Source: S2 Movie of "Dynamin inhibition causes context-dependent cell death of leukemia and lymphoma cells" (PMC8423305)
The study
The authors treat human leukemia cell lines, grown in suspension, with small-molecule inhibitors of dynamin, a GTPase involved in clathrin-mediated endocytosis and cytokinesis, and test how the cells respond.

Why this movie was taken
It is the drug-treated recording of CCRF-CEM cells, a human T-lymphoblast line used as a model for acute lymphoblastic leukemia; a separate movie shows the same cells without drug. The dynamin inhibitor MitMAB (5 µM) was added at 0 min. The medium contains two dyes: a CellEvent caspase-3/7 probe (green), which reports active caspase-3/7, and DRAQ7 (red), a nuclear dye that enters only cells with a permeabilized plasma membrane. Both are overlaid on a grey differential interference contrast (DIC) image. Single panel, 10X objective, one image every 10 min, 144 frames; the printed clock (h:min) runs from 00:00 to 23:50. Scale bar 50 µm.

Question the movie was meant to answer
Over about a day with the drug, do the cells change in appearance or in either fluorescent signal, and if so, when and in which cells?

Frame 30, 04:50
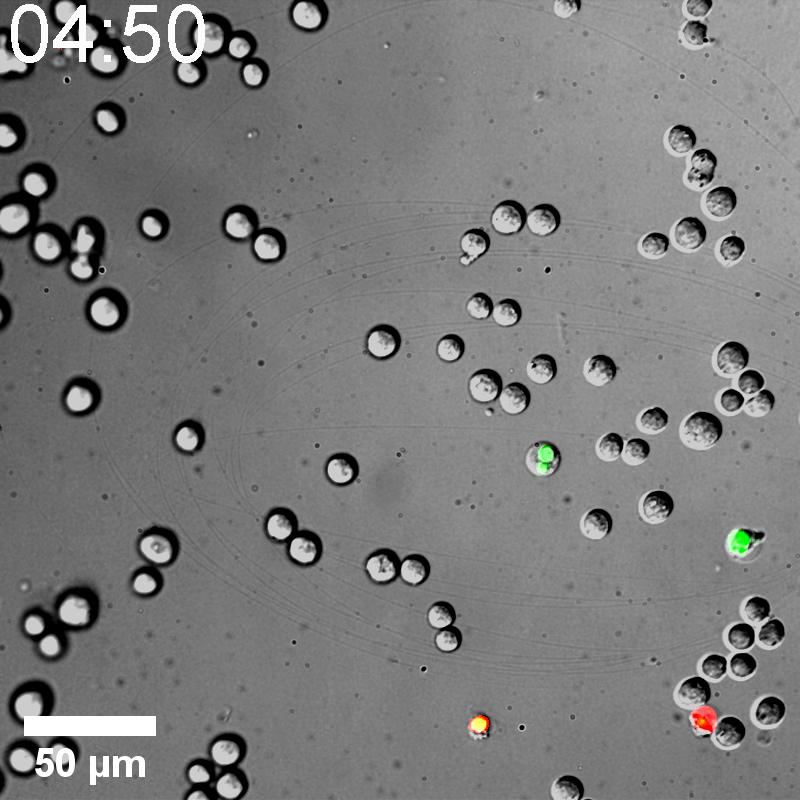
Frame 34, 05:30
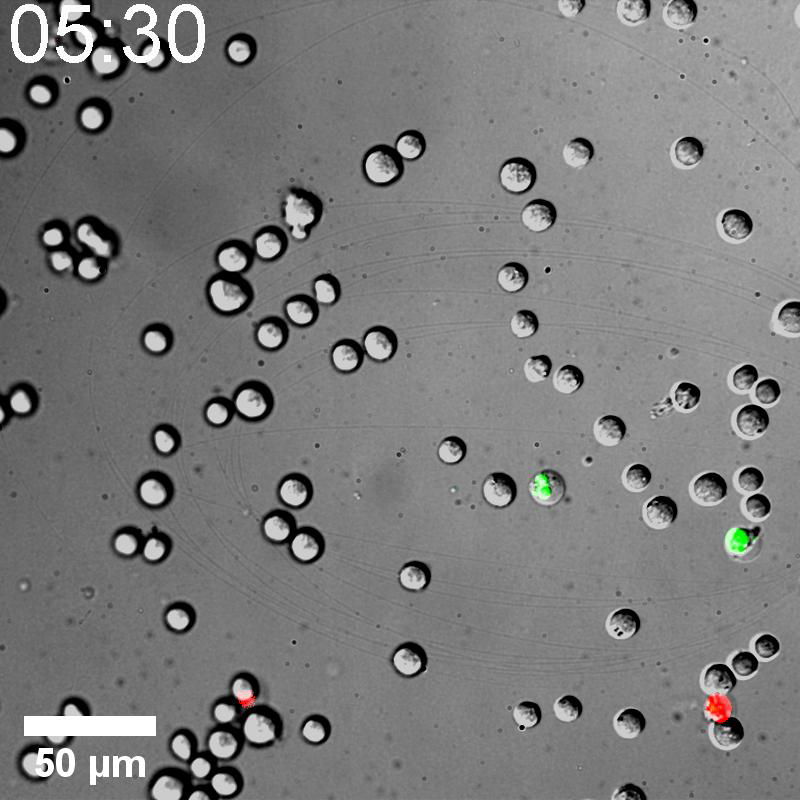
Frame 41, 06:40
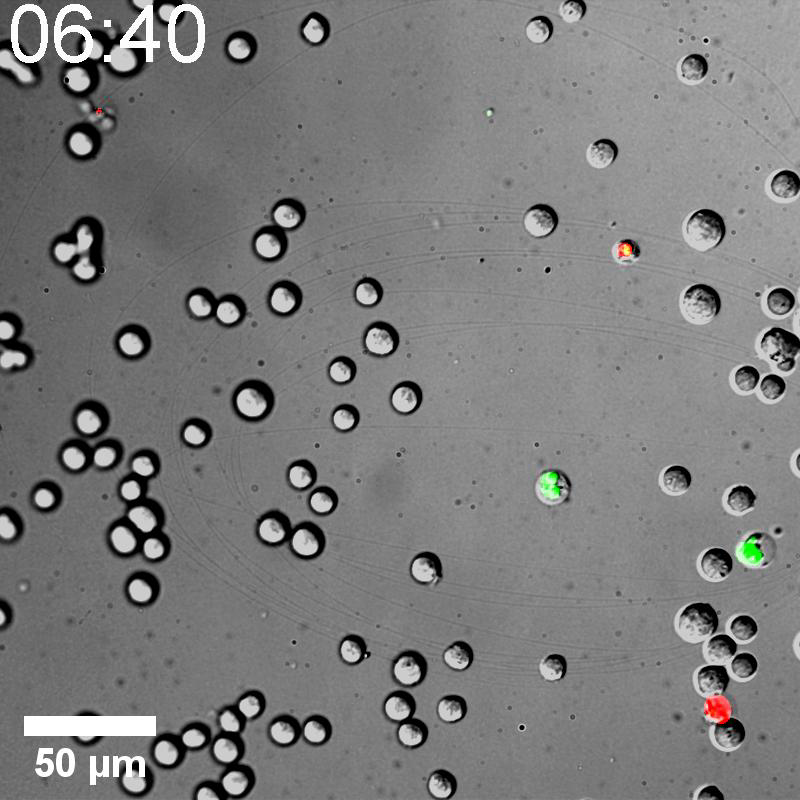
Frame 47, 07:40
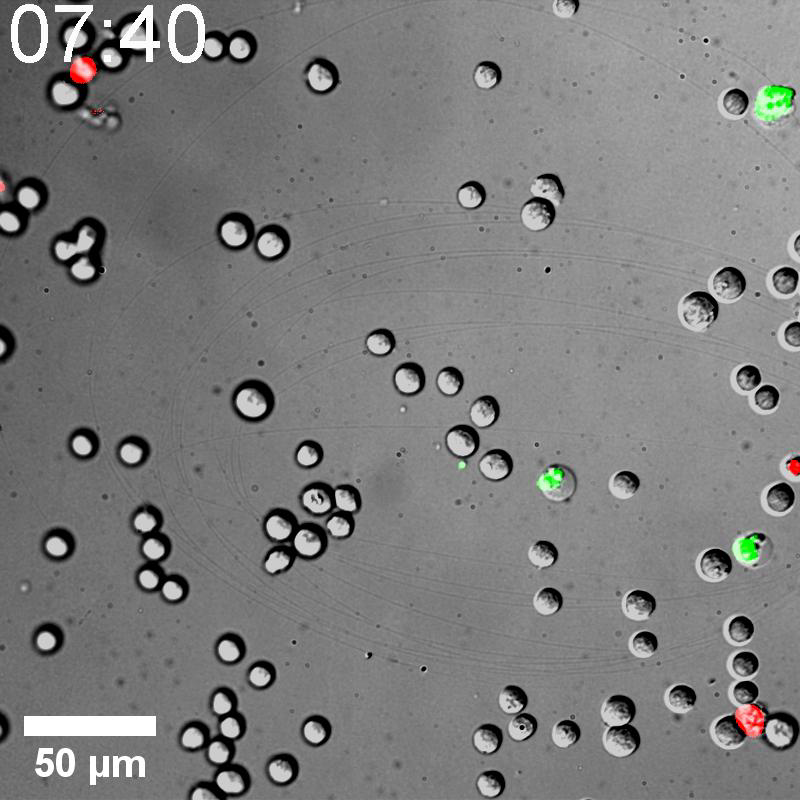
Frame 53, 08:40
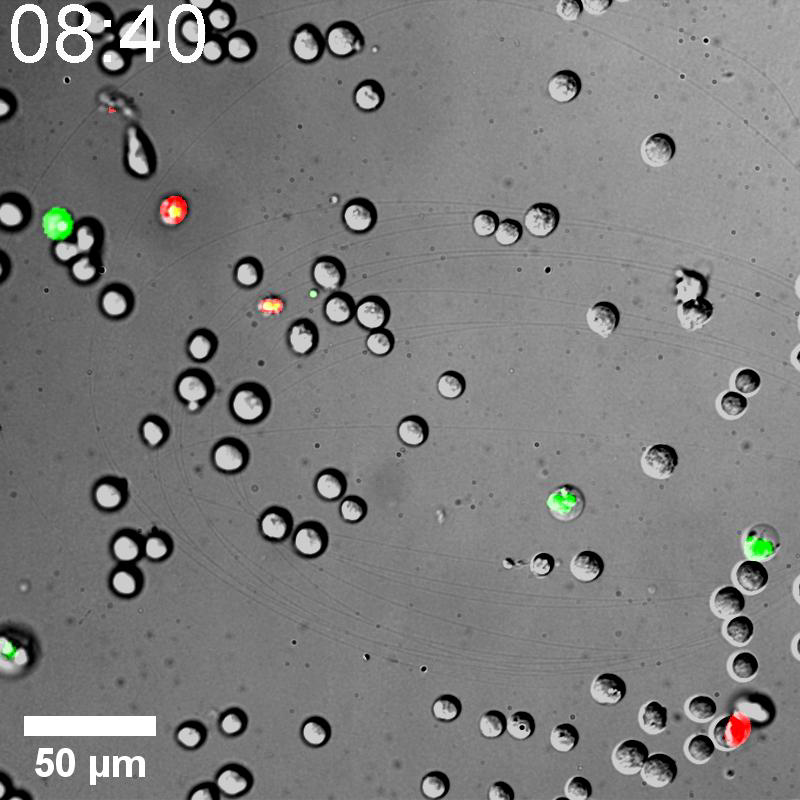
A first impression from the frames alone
Apoptotic cells tend to stop drifting and stay put, so caspase-positive cells accumulate in view. Frames: many cells drift through, but caspase-positive ones often settle and remain for hours. Examples are the ballooned pair after about 04:40, the compact cell that stops near 11:30, the cell arriving from the top at 11:40, the lower-left cell from about 14:10, and the left-edge and right-of-centre cells late on. Some unlabelled cells also settle, so this is a bias, not a rule. Inference: caspase-driven surface change (lipid exposure, a balloon touching the substrate, higher density) may make dying cells adhesive. It also means part of the late rise in positives is retention of old deaths, and it could explain the five stationary positive bodies in the untreated movie.

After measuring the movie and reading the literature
Dying cells settle no more than their neighbours
In this film of drug-treated leukemia cells, about nine dying cells were seen to stop drifting, but unlabelled cells in the same places and hours stopped at the same rate, so the film does not show that dying makes cells stay put.

The reader noticed that caspase-positive CCRF-CEM cells stop drifting and stay, and proposed that dying cells become adhesive. The stops are real. The bias they were meant to show did not survive the reader's own test.

Nine green bodies can be seen to halt, and 3 of 25 green tracks stayed still for six hours or more. Unlabelled cells also halt. When stops are counted by one rule and compared within the same period and part of the field, green cells made 8 stops where unlabelled cells predict 7.5; a stricter rule gave 6 against 6.0. Matched green and unlabelled cells were both still in 45% of steps, and unlabelled cells made 43 of the 47 stays of six hours or more. Few green stops were available, so a moderate difference is not excluded.

Some measurements lean the other way. Isolated green cells were still in 58% of steps against 41%, a subgroup result. In drug-treated THP-1 cells labelled cells were still more often (77% against 60%), though their stop rate was not clearly raised (29 stops against 23 expected), and permeable THP-1 cells were as still or stiller than unlabelled ones from four hours on. In untreated CCRF-CEM cells the gap is large (86% against 19%), but rests on four or five bodies among live cells that keep crawling, while other dead cells drift across the whole field.

The simplest reading is that the drug leaves most cells round and passively carried, and they settle regardless of caspase label. Unlabelled stillness rose from 18% to about 60% of steps. Adhesion was not measured; the CC2 slides may contribute, which is inference. Nothing here compares one cell before and after label onset.

Retention does add old deaths to late counts: 6 of 14 labelled tracks present at the end were at least ten hours old. The other eight were at most about six hours old. This would happen without any special stickiness. The still bodies in the untreated movie need no more than loss of crawling and chance stopping, although that movie cannot separate these from stickiness.

The paper does not discuss stopping. Its Fig 5 shows two control green bodies unmoved from 8 to 24 h, without comment, and its percentages come from flow cytometry. The nearest paper opened shows red cells exposing phosphatidylserine adhering under flow. Following cells through label onset on coated and non-adhesive surfaces, with annexin V, would settle it.

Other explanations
1. Caspase-linked stickiness or balloon contact (about 12%). For: isolated-cell excess in S2, stillness excess in S4; by eye, about 6 of the 9 bodies that stop are ballooned. Against: S2 stop-rate ratio 1.00-1.07. No annexin V or surface change in the movies. Before/after label onset in one cell could not be compared: 8 of 9 long stays that began unlabelled or green and ended labelled already began green, and onset in a freely moving cell is rare in view.
2. DRAQ7+ as a dose test, mixed: DRAQ7+ bodies drift in S2 and cross the field in S1, against; but in S4 they are still as often as or more often than unlabelled from 4 h on (0.44-0.89 vs 0.32-0.64), for, though by then THP-1 cells are in settled groups; DRAQ7+ stop rates are not raised in S4 (7 vs 10.1 expected).
3. Counting effect (about 10% as main cause of the impression): long stayers dominate positive cell-hours, and re-centring on one body inflated green stops.
4. Greater density (about 3%): focal height not measured; compact and ballooned cells both stop.

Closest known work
PMC3577872 (opened, passages), nearest: stressed red cells expose phosphatidylserine and adhere more to endothelium under flow, reduced by annexin V. Same: death-linked surface change with adhesion under flow. Differs: erythrocytes on endothelium, no caspase label.
PMC6177484 (opened, passages): heated malaria-infected red cells expose phosphatidylserine and bind CHO cells more, reduced by annexin V. Differs in the same ways.
PMC6137044 (opened, passages): amine-silane glass holds negatively charged cells. Same: general stickiness of amine glass; differs: yeast, bacteria and vesicles, no dying cells, not CC2.
PMC4820656 (opened): only references returned; not informative.
What is left as new: nothing positive; the movie supplies a negative comparison for one field. No paper found measuring stopping of CellEvent+ leukemia cells on slides (searches).

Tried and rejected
First segmentation merged clumps and timed out; replaced by radial-symmetry detection checked by eye. Nearest-detection stillness can score rocking blebbed cells as moving, so patch correlation was added. My earlier two-fold green arrest rate came from counts cleaned differently for the two classes; with one rule and matching it became 1.00-1.07, so it is withdrawn. The same rule recovers the visible green stops, 9 of 9, but some matched strata lack unlabelled cells and drop out (8 of 9 used). Stillness by field region is uneven: top centre green 0.78 vs 0.05, one body; most other regions equal or lower for green. Colour tracks may swap identity at crossings (track 5). The clock and scale-bar areas are masked. S1 is a positive control for the stillness measure. Not run, as the movies do not allow it: same-cell before/after comparison, annexin V, non-adhesive coating.

